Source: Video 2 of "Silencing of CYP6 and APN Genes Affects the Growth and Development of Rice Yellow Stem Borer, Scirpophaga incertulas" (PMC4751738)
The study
The authors design short (21-nucleotide) double-stranded RNAs against two genes of the rice yellow stem borer, CYP6 (a cytochrome P450) and APN (aminopeptidase N). They inject them into cut rice stems (variety TN1) and let larvae feed on the stems. As a test of specificity, larvae of another rice pest, the pink stem borer (PSB, Sesamia inferens), are fed in the same way.

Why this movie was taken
It belongs to the specificity test. The handwritten card in the view reads "PSB 15th day TREATED CYP", so it shows a PSB larva 15 days after the start of treatment with the yellow stem borer CYP6 dsRNA. The file has no descriptive caption; its identity comes from this card. Single view, apparently ordinary light through a magnifying eyepiece, with no fluorescent signal used. A larva, a piece of cut stem, the card and a ruler at the top are in view; the ruler's unit and the frame timing are not stated.

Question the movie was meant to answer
What are the appearance and behaviour of a PSB larva at this stage of the treatment?

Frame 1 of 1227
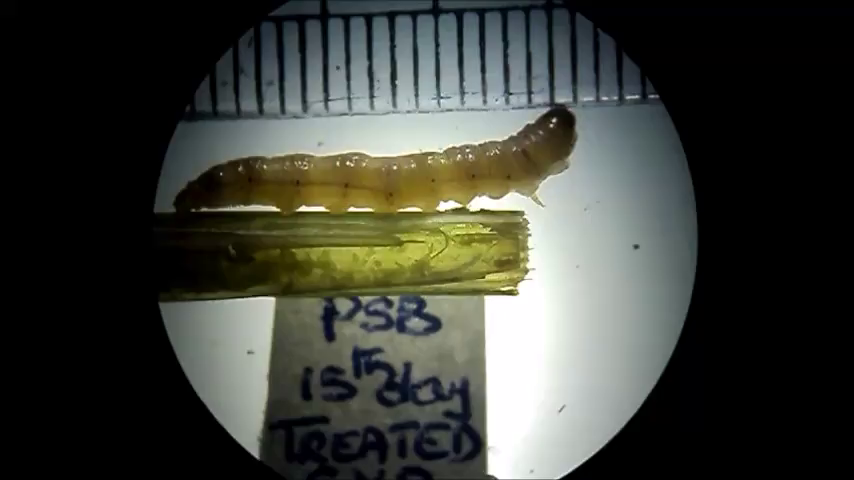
The system is a pink stem borer caterpillar resting on a cut rice stem, the tissue it normally tunnels through and eats. Its soft body works as a hydrostat: segmental muscles squeeze the blood-filled cavity under a flexible cuticle, while hooked abdominal prolegs anchor it. Air enters through spiracles and reaches the tissues by tracheae. CYP6-family P450s in insects often help detoxify plant compounds and insecticides, mainly in gut and fat body. Swallowed 21-nucleotide dsRNA could load into the RNA-silencing complex and destroy matching messages, but this one was designed against the yellow stem borer gene, so the test asks whether a different borer is spared.

At day 15 the larva holds a braced posture: its prolegs meet the stem at regular intervals, while the head and thorax rear up beyond the cut end, with a thoracic leg hanging free. That takes muscle tone and internal pressure, so the animal is probably alive, and such rearing is common in caterpillars that search at an edge. The body is plump, without obvious shrivelling or widespread blackening; the row of dark lateral spots fits spiracles, and the line joining them is probably the tracheal trunk. One frame cannot show movement or feeding, and without an untreated larva or a measure of CYP6 transcript, it cannot show whether silencing occurred.

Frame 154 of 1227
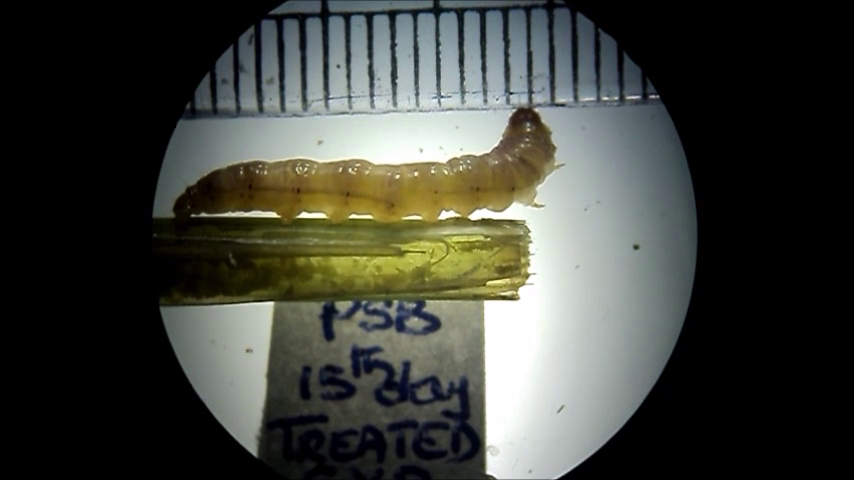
The larva is alive and moving under its own control: it arches its head and thorax back, away from the stem, then holds the bend. Most of the swing is over by about frame 52, and the pose then stays nearly fixed, with a small late shift of a thoracic leg. The dorsal thoracic folds bunch together while the leg-bearing underside opens outward, as expected if dorsal longitudinal muscles shorten and ventral ones lengthen around pressurised blood. The abdominal prolegs keep their places on the stem, providing a base for the front to move against. That base is loose: the stem drifts toward the ruler until about frame 49, then shifts away from it by just over half a ruler division as the swing ends with the head at the ruler's edge, carrying the gripping abdomen. The larva may be pushing it, though an outside nudge is possible.

The bend could be searching beyond the cut edge or a defensive response to light or handling; the held pose does not separate these. The stem, card and ruler probably lie flat and are seen from above, so my earlier "rear up" need not mean lifting against gravity. Neuromuscular control clearly persists at day 15, but this says nothing about CYP6 transcript levels.

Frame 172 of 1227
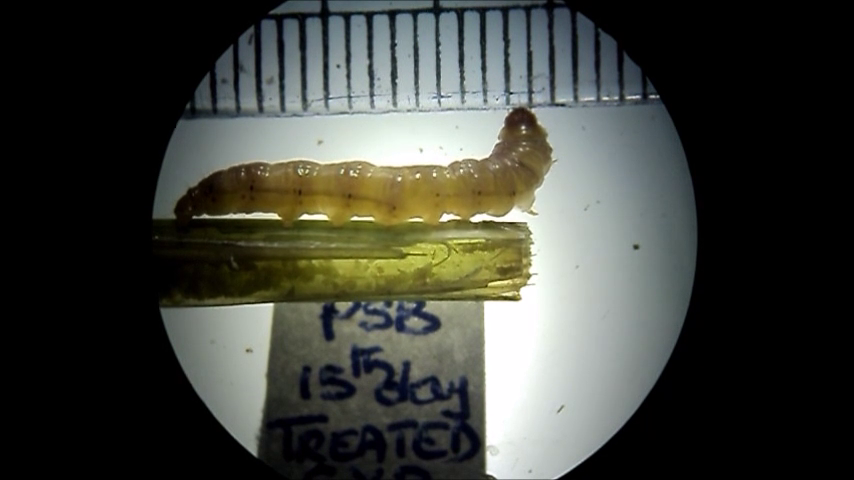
The larva keeps its arched posture but makes a fine adjustment at the front: the head capsule turns and the thorax draws slightly further back. The head looks rounder, with the pale fold behind it more exposed, and most of this appears between about frames 160 and 163. The thoracic legs are also drawn a little closer to the body, so the head, thorax and legs are being adjusted while the abdomen stays gripped. A small extra contraction of dorsal thoracic muscles, with neck muscles rotating the head, would explain this.

The abdominal prolegs stay in contact with the stem, which itself shifts by a hair relative to the card, carrying them with it. The larva may be pushing the loose stem as it bends, though an outside nudge is possible. There is no crawling or feeding here. The small, localised movement argues against a rigid, unresponsive pose, but it does not say whether the larva is searching or defending itself.

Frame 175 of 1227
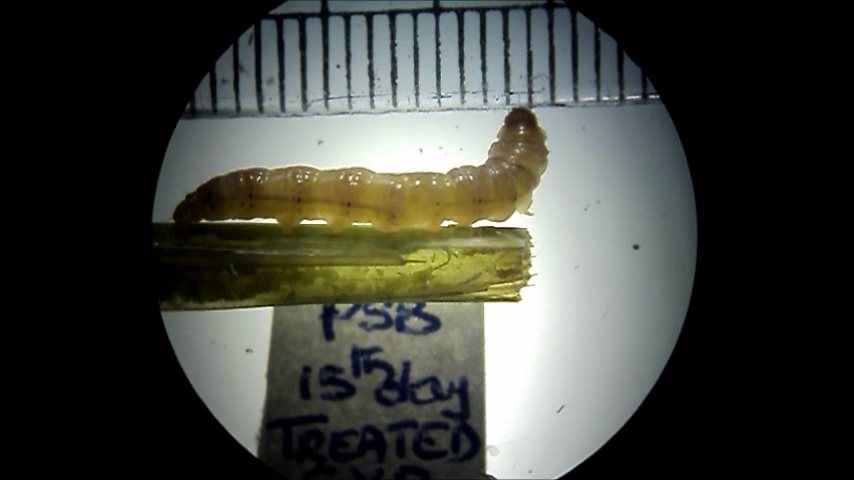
The larva keeps its hold on the stem while the stem shifts away from its head, so the animal is stretched between an anchored abdomen and a front end that stays almost in place. The stem's upper edge and surface markings move clearly against the card, while its lower edge moves less, as if the loose piece rolls slightly. The prolegs and mid-abdomen travel with it, and the gap between two middle prolegs closes as the belly settles against the surface. The raised thorax becomes a little longer and narrower, with its leg-bearing side drawn in.

Prolegs gripping with hooked crochets would explain this shared movement; in other caterpillars, that grip holds passively until muscles retract the hooks. The head lies close to the ruler's edge, so the larva may be pushing against it and driving the stem away, but contact is uncertain and an outside nudge remains possible. The abdomen has not crawled along the stem.

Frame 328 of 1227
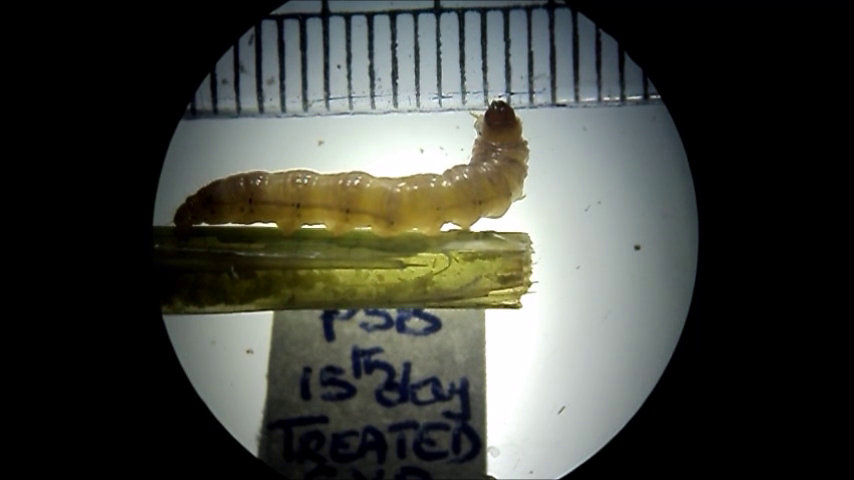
The larva changes from holding a bend to actively reaching with its head. Through about frame 226 the thorax only leans a little away from the abdomen, but by frame 277 it bends back over the body. By frame 303 the head pushes out across the ruler's edge, showing the pale collar behind it and fine projections at its tip, probably mouthparts or antennae. Abdominal muscles squeezing blood forward while neck and thoracic muscles steer would produce this. By frame 328 a small leg-like appendage shows on the inner side of the bend, beside the head, so the thorax has probably twisted about its long axis.

Caterpillars sample surfaces with antennae and palps, so reaching and turning favour searching over a frozen defensive pose, without excluding defence. The stem shifts slightly further from the ruler as the head reaches it, with the prolegs still attached. This supports the larva pushing against the ruler, though contact remains unproven. It still neither crawls nor visibly feeds.

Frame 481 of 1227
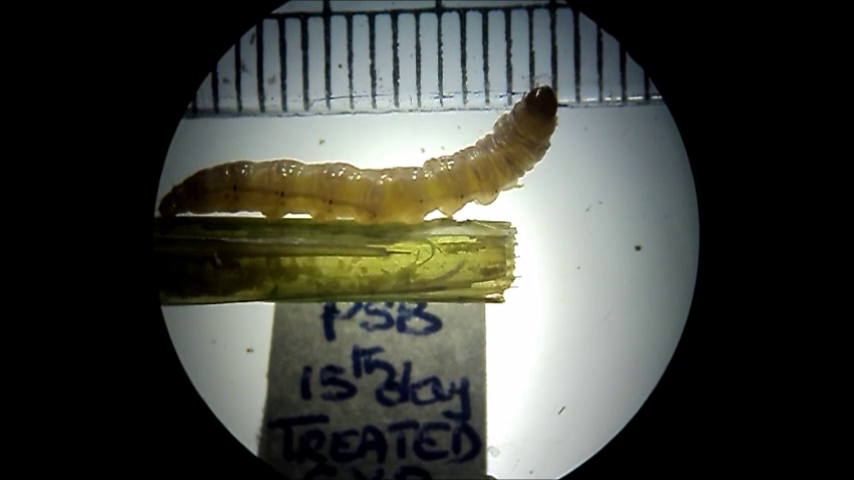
The larva opens its sharp bend and reaches outward past the cut end, in two strokes rather than one sweep. The head advances until about frame 379, settles back slightly through frame 430, reaches further by frame 455, then draws back a little again. At each reach the head and front thorax roll, bringing the pale collar and a leg-like appendage into view on the inner side; by frames 405 and 481 the dark head capsule faces the viewer again. Relaxing dorsal thoracic muscles while abdominal pressure pushes blood forward would lengthen the front, with one-sided contractions probably twisting it. Repeated reach, turn and withdrawal further favours searching over a frozen defensive pose.

The stem slides backward overall, carrying the gripping abdomen, and rocks away from the ruler at each reach and toward it between them. That timing strengthens the case that the larva's own pushing moves the stem, though head contact is still unproven. The prolegs show no crawling along the stem, and no feeding is visible.

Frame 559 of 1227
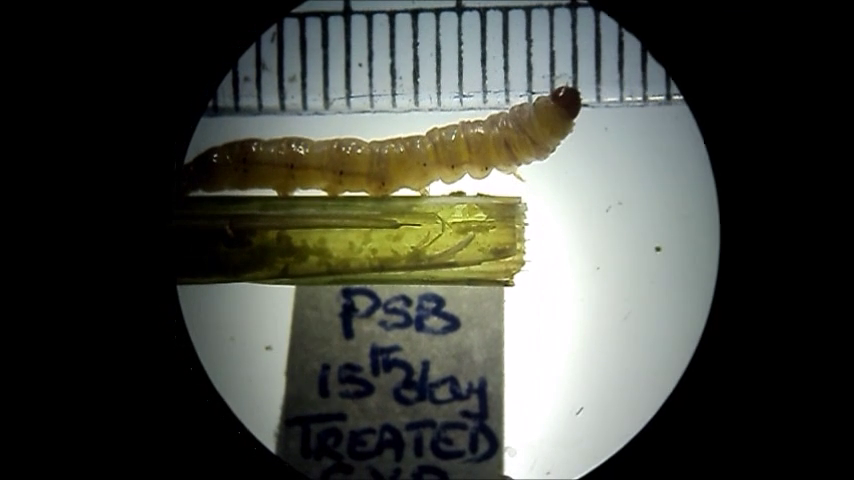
The larva draws back from its reach and then extends again, straightening the sharp bend into a long, shallow curve. The head withdraws slightly while the gripping abdomen comes nearer the ruler; by about frame 533 the head reaches out again, ending slightly further past the cut end. Easing of dorsal thoracic contraction, followed by blood pressure lengthening the front, would explain this. The front of the abdomen peels off the stem early on, leaving the foremost proleg pair with only a narrow contact, while the prolegs behind keep their places.

The stem carries the abdomen toward the ruler by frame 520, leaving a gap beside the card, then settles partly back as the head re-extends. It also rolls slightly and slides backward. Part of the straightening is therefore the abdomen moving beneath the head. This fits the earlier rocking pattern and the larva pushing its loose support, though head contact remains unproven. The thoracic legs hang free, with no crawling or feeding visible.

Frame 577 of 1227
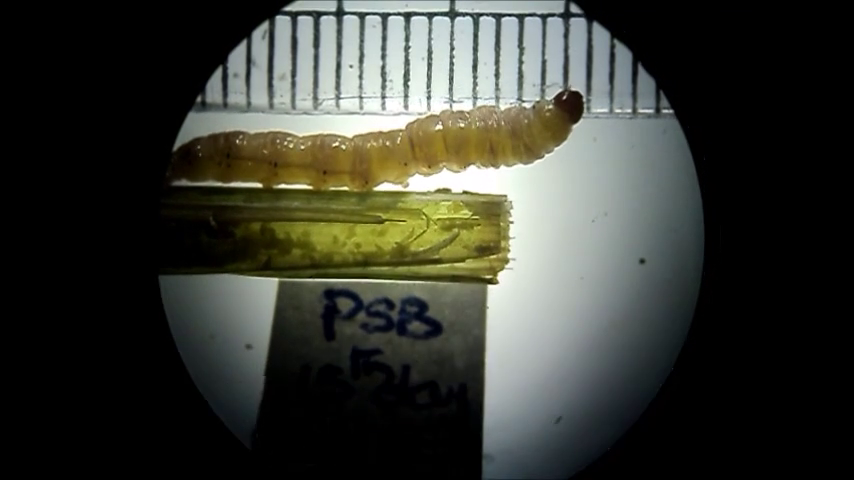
The larva reaches again and begins to roll its front end about the long axis, turning ahead of the abdomen. As the whole view shifts, the ruler and stem are the useful references: the head advances past the cut end relative to both, and the length from the foremost abdominal proleg to the head grows by roughly 10 to 15%, fastest after about frame 568. At the same time the hanging thoracic leg vanishes from the stem side by frame 574, the near-side spiracle spots of the front abdomen lie at the stem-side edge, and a dark spot just behind the head lies on the ruler side. The back is therefore probably turning toward the viewer, with the legs swinging round to the ruler side. Blood pushed forward by contraction farther back would lengthen the front, and oblique body-wall muscles could twist it; the greater apparent depth may come partly from the roll.

The foremost proleg, already in narrow contact, now appears clear of the stem, while the prolegs behind keep their places. Muscles that retract its hooks probably released it, freeing more body for the reach and the turn. With no stepping by the rear prolegs, this is still anchored probing, with neither crawling nor feeding visible.

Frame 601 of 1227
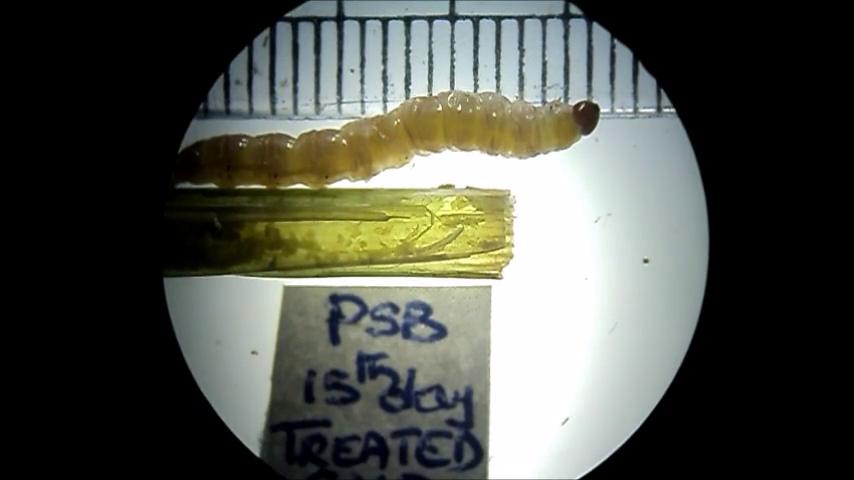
The larva carries its roll backward along the body and peels off the stem one proleg pair at a time. The foremost pair was already clear. Between about frames 593 and 601 the next pair back also lets go, while the pairs behind keep their places. By about frames 589 to 598 fine thoracic-leg tips line the ruler side of the thorax and none remains on the stem side, whereas the rear half still shows its flank, with the row of spiracles and gripping prolegs beside the stem. The front has thus turned well ahead of the rear. Oblique body-wall muscles could produce this twist, with hook retraction freeing each pair as the turn reaches it. In a crawling caterpillar, a step normally starts at the rear and travels forward, so release from the front backward is not a crawling step.

The head moves nearly one ruler division further past the cut end, while the lifted front abdomen and thorax arch into a hump. Because the body is twisted, that hump mixes sideways and back-to-belly bending, so the muscles behind it cannot be assigned from the outline. The stem moves a little toward the ruler, widening the gap beside the card.

The larva's trunk now overlies the ruler markings, so the ruler's edge is not simply blocking it; this weakens my earlier pushing explanation. Its paler, clearer body follows brighter backlighting, not a physiological change.

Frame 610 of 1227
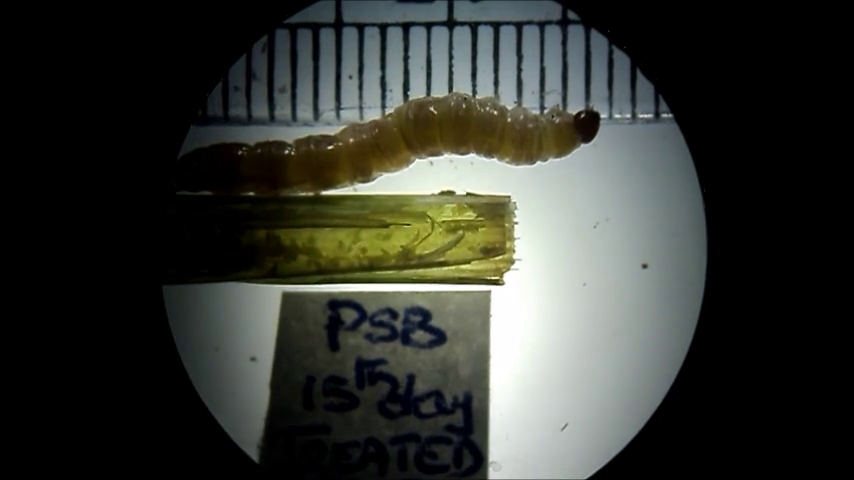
The larva goes on rolling from the front while its rear keeps hold of the stem, changing posture without gaining ground. From about frame 604 a spiracle spot of the front abdomen shows at the crest of the hump, on the ruler side, and the released front prolegs drop out of the stem-side outline. The flank with its spiracles still lies beside the stem only farther back. The twist has therefore passed from the thorax into the front abdomen, as expected if oblique muscles turn one segment after another against the anchored rear. The S-shaped bend deepens slightly and the head reaches hardly any farther past the cut end.

The grip farther back persists and no proleg takes a step, so this is a supported turn, without crawling or visible feeding. The larva darkens together with the stem and card, so dimmer lighting explains it, not a change in pigment or health.

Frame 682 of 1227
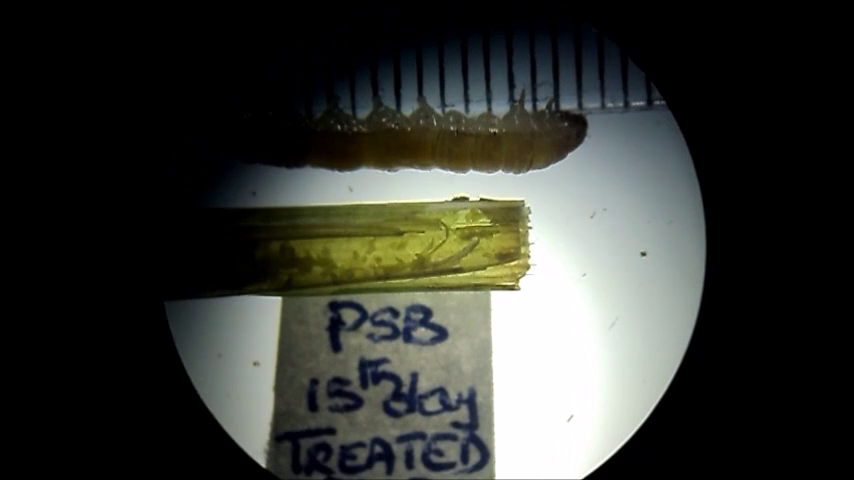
The larva completes its roll by letting go of the stem, then takes a crawling step along the ruler. The turn reaches the rear last: middle proleg tips face the ruler side by frames 616 to 622 while the tail end still touches the stem, and by 634 a gap separates the visible body from it. Between 613 and 625 the stem slides about two thirds of a ruler division toward its cut end and drops back toward the card, as if released from the larva's hold. Proleg retractor muscles probably freed the hooks while oblique body-wall muscles twisted the trunk, although tipping off a loose stem could contribute. The legs sort by segment: thoracic legs, two legless abdominal segments, then stubby prolegs, so the belly now faces the ruler.

From about frame 640 a wave runs from back to front. The rearmost visible proleg pair moves ahead by 646, the next pairs in turn by about 652, 655 and 658, and the legless segments and a thoracic leg by 664, most of them by about one and a half ruler divisions. The head waits, then draws in, so the front is compressed. Other caterpillars crawl by a similar contraction starting at the terminal segment, with prolegs detaching in sequence (PMC12015574). The tail itself is lost in dim light. No feeding is visible.

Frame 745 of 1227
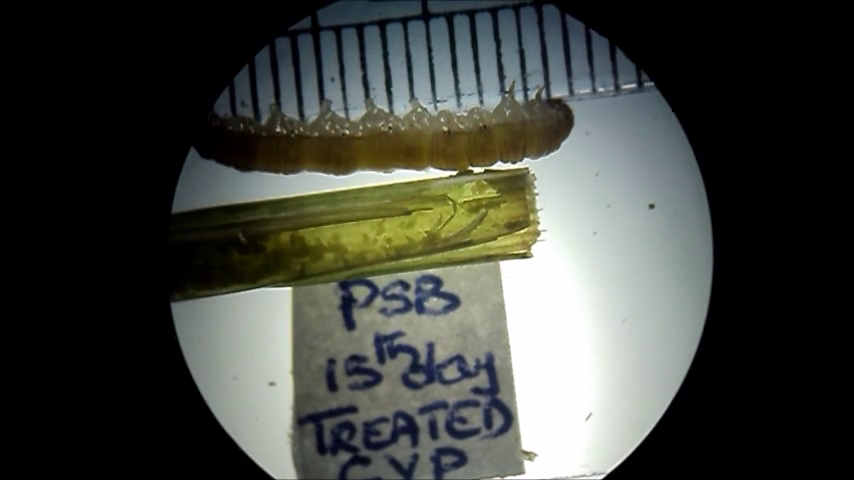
The larva stops after its crawling step and holds a nearly straight posture, its head drawing in slightly by about frame 694 and then staying almost put. The prolegs keep their spacing and, within measurement error, their places against the ruler, so no second wave follows. Steady segmental muscle tone around pressurised blood would maintain this shape; it could be a pause after rolling and stepping or a response to handling.

The stem, card and background specks come toward the animal together between about frames 697 and 703, so this is an outside shift, not the larva pushing. The larva stays with the ruler, so its prolegs, which overlap the ruler's edge, may be gripping there.

Better lighting now exposes nearly the whole trunk: four abdominal proleg pairs behind two legless segments, a pale belly and a brown back, with no widespread blackening or obvious shrivelling. The visible body spans about 17 ruler divisions, with the tail end cut off. No feeding is visible, and intact appearance does not show whether CYP6 was silenced.

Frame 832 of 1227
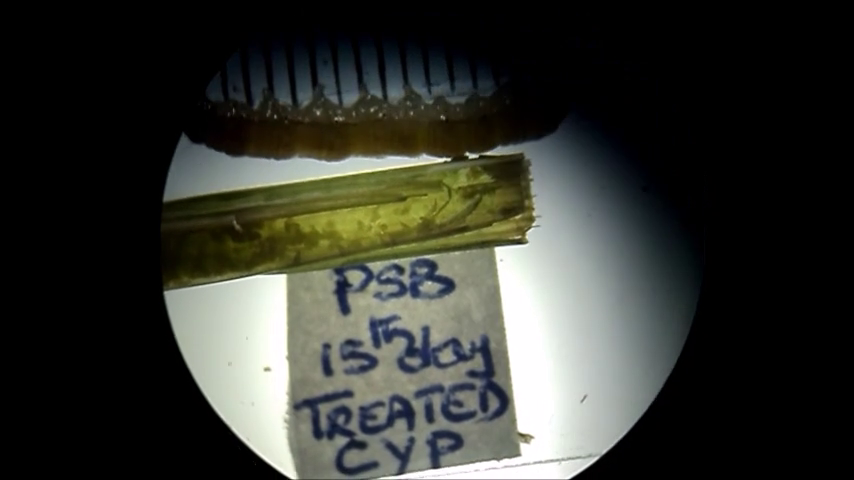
The larva remains in its nearly straight pose and makes no measurable movement of its own. Its prolegs keep both their spacing and their places against the ruler marks. The gap between its back and the stem also stays the same, because animal, ruler, stem and card all shift together at the end. Segmental muscles and blood pressure probably still maintain the trunk's shape, although a quiet caterpillar needs little active effort to lie like this.

After the earlier reaching and rolling, this longer stillness fits a pause, or a defensive freeze after disturbance. It is weak evidence for treatment-induced weakness, since the same animal moved vigorously shortly before. Because nothing pulls larva and ruler apart here, the suggested proleg grip on the ruler remains untested. The trunk stays plump, with no crawling or feeding visible. By frame 832 the head and thoracic legs are lost in dim light, so small movements there would be missed, and the darker body is not a change in health.

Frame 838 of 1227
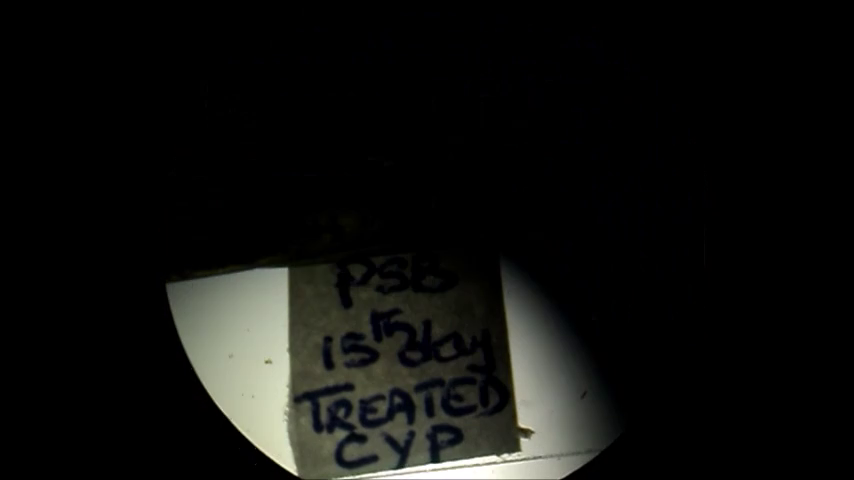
The larva shows no new behaviour before it is lost from view. At frame 834 it still lies nearly straight, with its prolegs against the same ruler marks and the same narrow gap between its back and the stem, so the pause continues at least that far. By frame 837 darkness covers the whole animal, the ruler and most of the stem. Because the darkness hides these fixed objects too, it reflects lost light or eyepiece alignment, not the larva crawling away or its cuticle blackening.

From here the larva's posture, grip and movement cannot be judged. The stem's lower edge, still faintly visible, keeps its place against the card, so there is no sign of the stem being pushed. That is weak evidence for continued stillness, since the larva had already left the stem and could move without disturbing it. Nothing here bears on feeding or CYP6 silencing.

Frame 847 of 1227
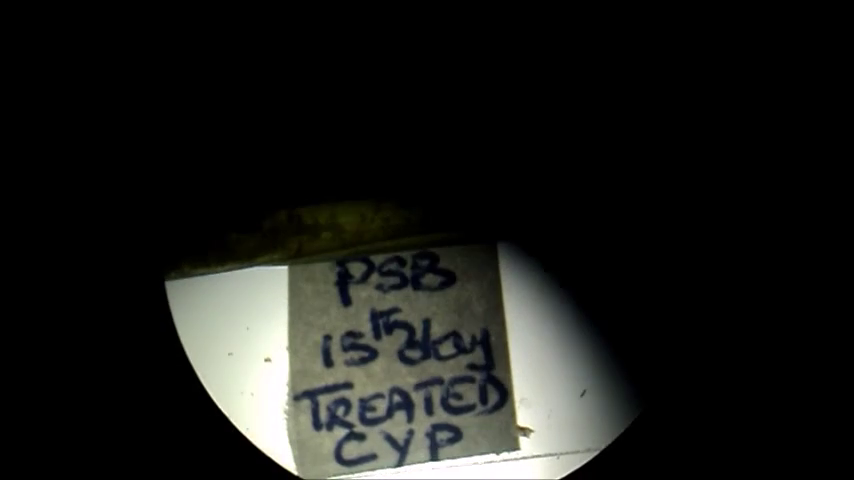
The larva is still hidden, so its posture, grip and movement cannot be followed over this interval, and the pause last seen at frame 834 can be neither extended nor ended. Part of the rice stem comes back into view by frame 847, lit from the card side, but the strip beyond it where the larva lay stays dark. The stem's returning surface supports the earlier reading that the darkness came from lost light, not from the animal moving away or blackening.

The stem's lower edge keeps its place along the card, so nothing is visibly pushing or rolling it. A larva gripping or climbing back onto this loose piece might have rocked it, as it seemed to earlier, but a quiet return or movement along the ruler would leave no trace here. This stretch adds no evidence about the larva's vigour, feeding or CYP6 silencing.

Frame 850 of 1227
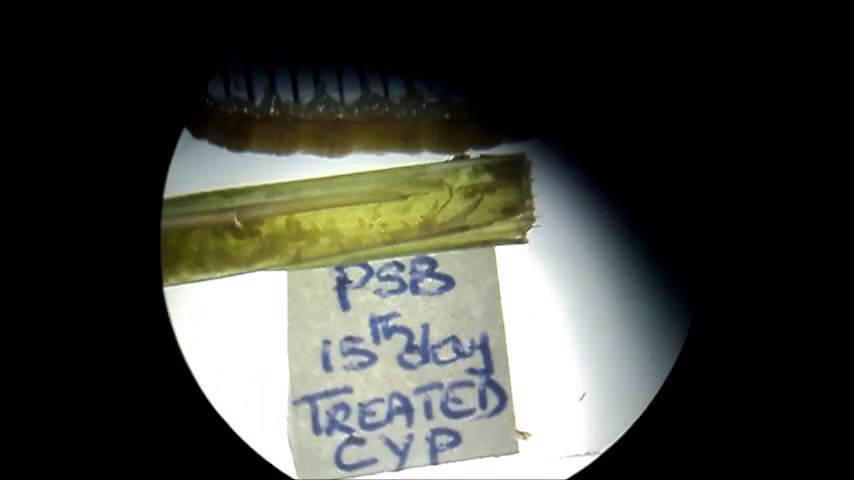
The larva's trunk is still lying where it was last seen, beside the ruler, so it neither crawled away nor climbed back onto the stem while hidden. As light returns, the abdomen reappears nearly straight, with its back toward the stem across a narrow gap and its stubby prolegs at the same ruler marks. The abdomen's pause therefore probably lasted through the blackout, although small movements that reversed would have been missed. The head and thorax remain in shadow, so the front end may have moved without being seen. Low, steady muscle tone around pressurised blood would be enough to hold the trunk's shape.

The back's outline is full and gently scalloped by the segments, so the body has not visibly collapsed or shrivelled. Its brown back shows again too, confirming that lost light caused the darkness, not cuticle blackening. The stem also keeps its place on the card, as expected if nothing pushed it. The visible trunk shows no step or feeding.

